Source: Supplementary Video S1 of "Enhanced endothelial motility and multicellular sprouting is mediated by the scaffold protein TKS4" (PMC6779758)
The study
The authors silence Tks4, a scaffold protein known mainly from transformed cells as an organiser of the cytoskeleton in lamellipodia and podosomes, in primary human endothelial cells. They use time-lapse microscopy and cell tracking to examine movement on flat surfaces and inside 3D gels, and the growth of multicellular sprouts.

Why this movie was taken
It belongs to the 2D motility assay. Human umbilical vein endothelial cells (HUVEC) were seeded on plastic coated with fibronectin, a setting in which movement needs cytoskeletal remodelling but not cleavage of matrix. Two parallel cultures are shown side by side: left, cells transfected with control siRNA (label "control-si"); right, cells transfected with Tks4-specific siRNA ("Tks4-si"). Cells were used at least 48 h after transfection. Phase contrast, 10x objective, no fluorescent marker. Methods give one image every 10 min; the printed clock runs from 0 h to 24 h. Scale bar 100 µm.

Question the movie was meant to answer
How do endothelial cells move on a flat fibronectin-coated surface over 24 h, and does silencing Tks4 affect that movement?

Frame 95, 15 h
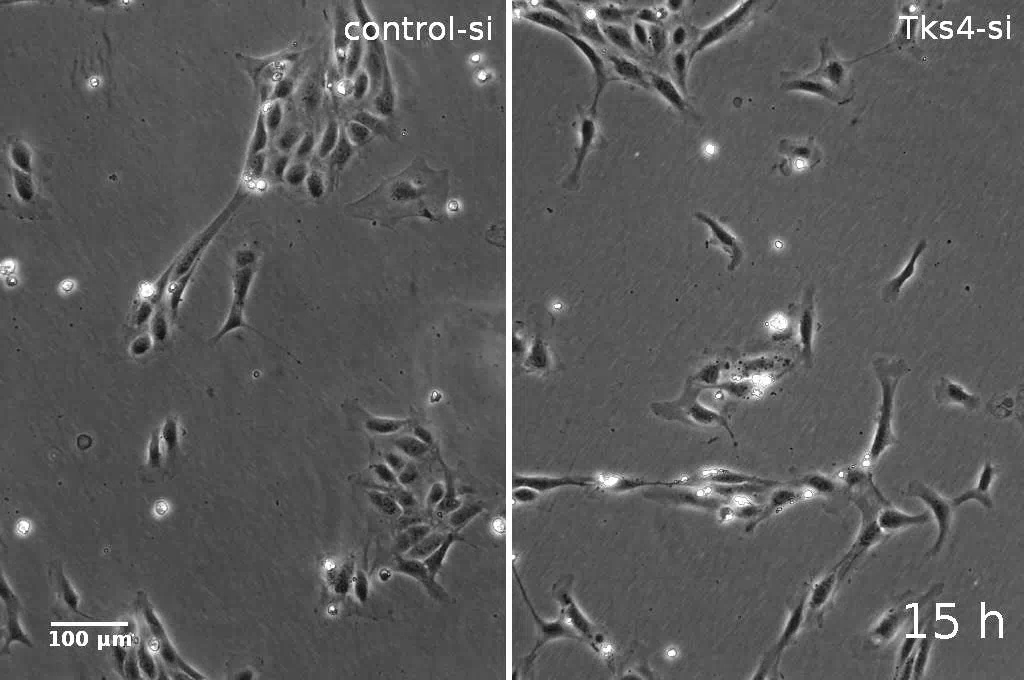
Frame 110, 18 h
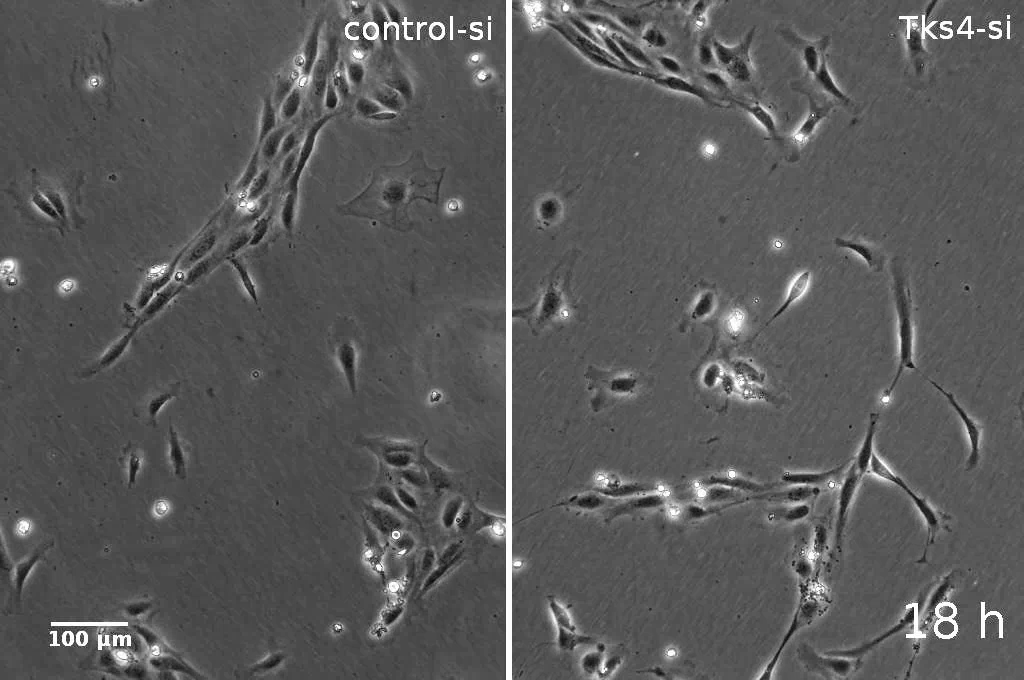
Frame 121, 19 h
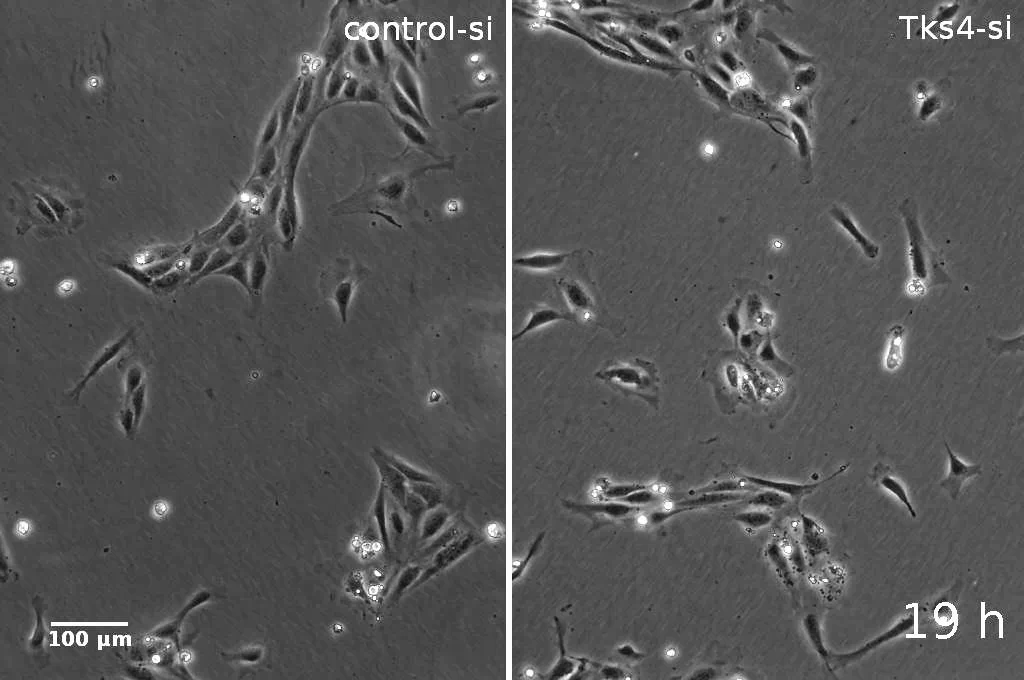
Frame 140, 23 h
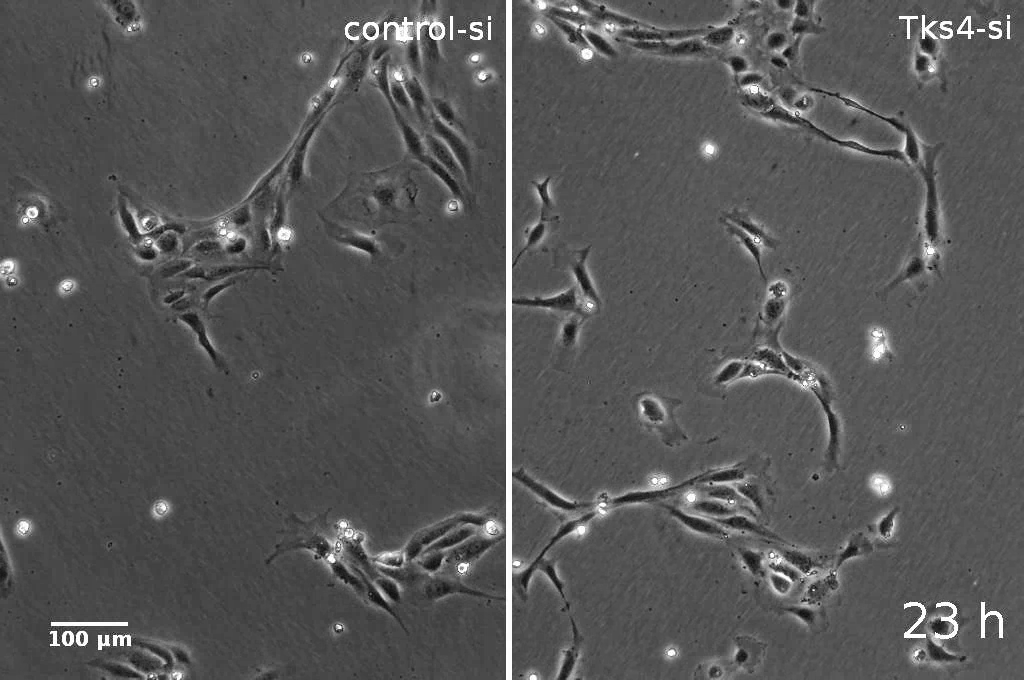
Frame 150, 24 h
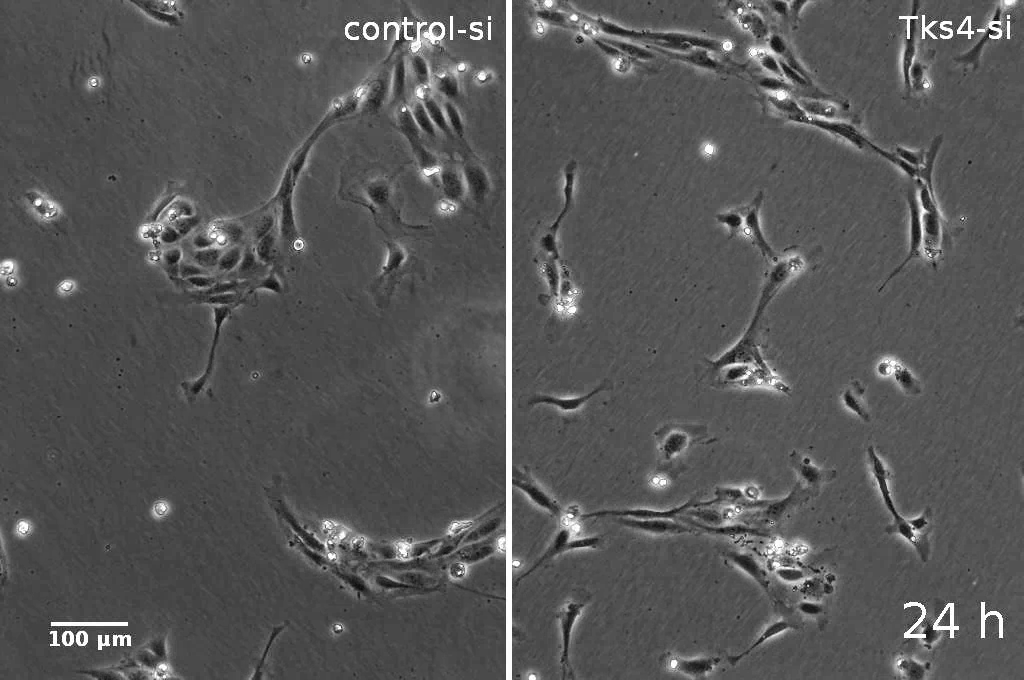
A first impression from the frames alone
A collapsed, multilobed bright cell appears to give rise to a spread cell hours later. Seen: the cell stays refractile and lobed for about 2 h, which looks like the deaths elsewhere. A small dark cell then appears beside or from it (about frame 137), is hard to separate at frame 140, shows a flat foot at frame 141, and is an elongated attached cell next to the bright clump at frame 150. Established: normal mitosis rounds smoothly and usually respreads within about an hour. Inference: recovery after near-death (anastasis-like), an abnormal division with one surviving daughter, or shedding of part of the cytoplasm. A migrating cell emerging from behind the clump is a serious alternative.

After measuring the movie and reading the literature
A small spread cell emerges from beaded remains
In one event, a blood-vessel lining cell in a Tks4-silenced culture collapsed into a bright, beaded body that looked dead, and about 100 minutes later a small, dark, moving cell spread out of one bead with no other cell crawling in; whether the collapsed body was one cell or two overlapped cells is not proven.

This is one event, and two tests it needs, a nuclear label and a caspase reporter, cannot be run on the film.

Endothelial cells here move as strands that stretch, break and rejoin. In the Tks4-silenced field a strand broke between frames 120 and 121, and two touching cells lost their spread shape in that interval. The narrow upper cell became a vesicular sphere on its neighbour's tail and did not recover. The lower cell pulled in its tail, became a bright lobed ball and, from frame 124, a short row of beads, with almost no dark region for ten frames.

The first reader placed the recovery at about frame 137. It starts at 132, when the upper bead turns dark and flat while the lower beads barely change. The dark body ruffles, nearly disappears over the lower beads at 138-140, then comes out on the other side and stays spread beside the debris. A cell crawling in is rejected: the nearest neighbour was still 10 px away when the dark body appeared, and it can be followed leaving. The observation is confirmed and its timing corrected.

Its meaning is less certain. Three of three divisions followed in the film were smooth and brief, with two spreading daughters, so ordinary mitosis is a poor fit; a failed division remains possible. The main rival is two overlapped cells, one of which died: a refractile body folded into this strand at 110-112, and a bright seam ran along it later. Against that, counting by eye gives seven cells before and seven after, so the strand needs to be only one cell. Overlap can hide cells, so I give 62% to one cell and 20% to two.

Cause and mechanism are untested. Blebbing after abrupt retraction looks similar to early apoptosis, so this is not evidence of anastasis, and one event says nothing about Tks4. No clear second case appeared in S1, S2 or S3; an isolated collapsed cell in S3 stayed a ball for over 30 frames.

The source paper reports only movement and spread area. Recovery of this kind is known: untreated HeLa cells with spontaneous caspase activation survive about half the time, and cells can recover after fragmentation. What is left is the setting, primary endothelium without an added inducer, and the opposite fates of two neighbours. Untreated HUVEC with a nuclear label and caspase reporter would decide it.

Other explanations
1. Two overlapped cells in the clump, one dying and one live: about 20%. FOR: refractile body collapsing onto the strand at 110-112, seam at 115-116 and 119. AGAINST: 7 cells before, 7 after (by eye); one spindle at 118-120.
2. Abnormal mitosis with one surviving daughter: about 10%. FOR: rounding, elongation at 126-130, spreading of one end. AGAINST: 3 of 3 divisions followed in S1 were smooth, bright for about 2-4 frames, with both daughters spreading within 1-3 frames; the first bead is small and comes off before the elongation.
3. Motile fragment without a nucleus: about 4%. FOR: small dark body. AGAINST: dense grainy core, active to the last frame; not excluded.
4. Migrating cell from outside: about 3%. AGAINST: gaps and both neighbours followed.
5. Optical or splicing artefact: about 1%.

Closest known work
Nearest: PMC9942801 (opened), survival after direct caspase-3 activation in HeLa. Same: shrinkage or blebbing followed by survival, including about 50% of untreated cells that spontaneously activated the reporter, and a blebbing abortive mitosis. Different: engineered HeLa with a caspase reporter. 
PMC6170572 (opened), anastasis review. Same: HeLa and H446 cells recover after forming apoptotic bodies. Different: inducer added then washed out, and fragments fuse back; here debris persists.
PMC12610564 (opened), review: recovery after apoptotic bodies in tumour cells.
PMC4876976, PMC5447132 (abstracts only): blebbishields, cancer stem cells. PMC4490561 (abstract only): beaded apoptotic bodies in monocytes, no recovery described in the abstract.
Left as new: only the setting, one primary endothelial cell with no added death inducer, and opposite fates of two neighbours collapsing together. No such paper surfaced; that is not proof of absence.

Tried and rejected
Incoming cell: rejected. Ordinary mitosis: rejected against 3 divisions. Frozen or spliced frames: rejected. Lobes as merely the earlier debris dot: only partly possible, 13-185 bright px against 344-513 px for the clump at 122-131. Second example at S1 143-150: ambiguous. S1 frame 93 collapse: stays debris among neighbours. S3 bright ball at 116-125: carried by a neighbour. Automatic recovery rate: abandoned, the detector picks up debris, scale bar and bright cell edges on collagen. Volume loss: not claimed, phase halo makes area unreliable.

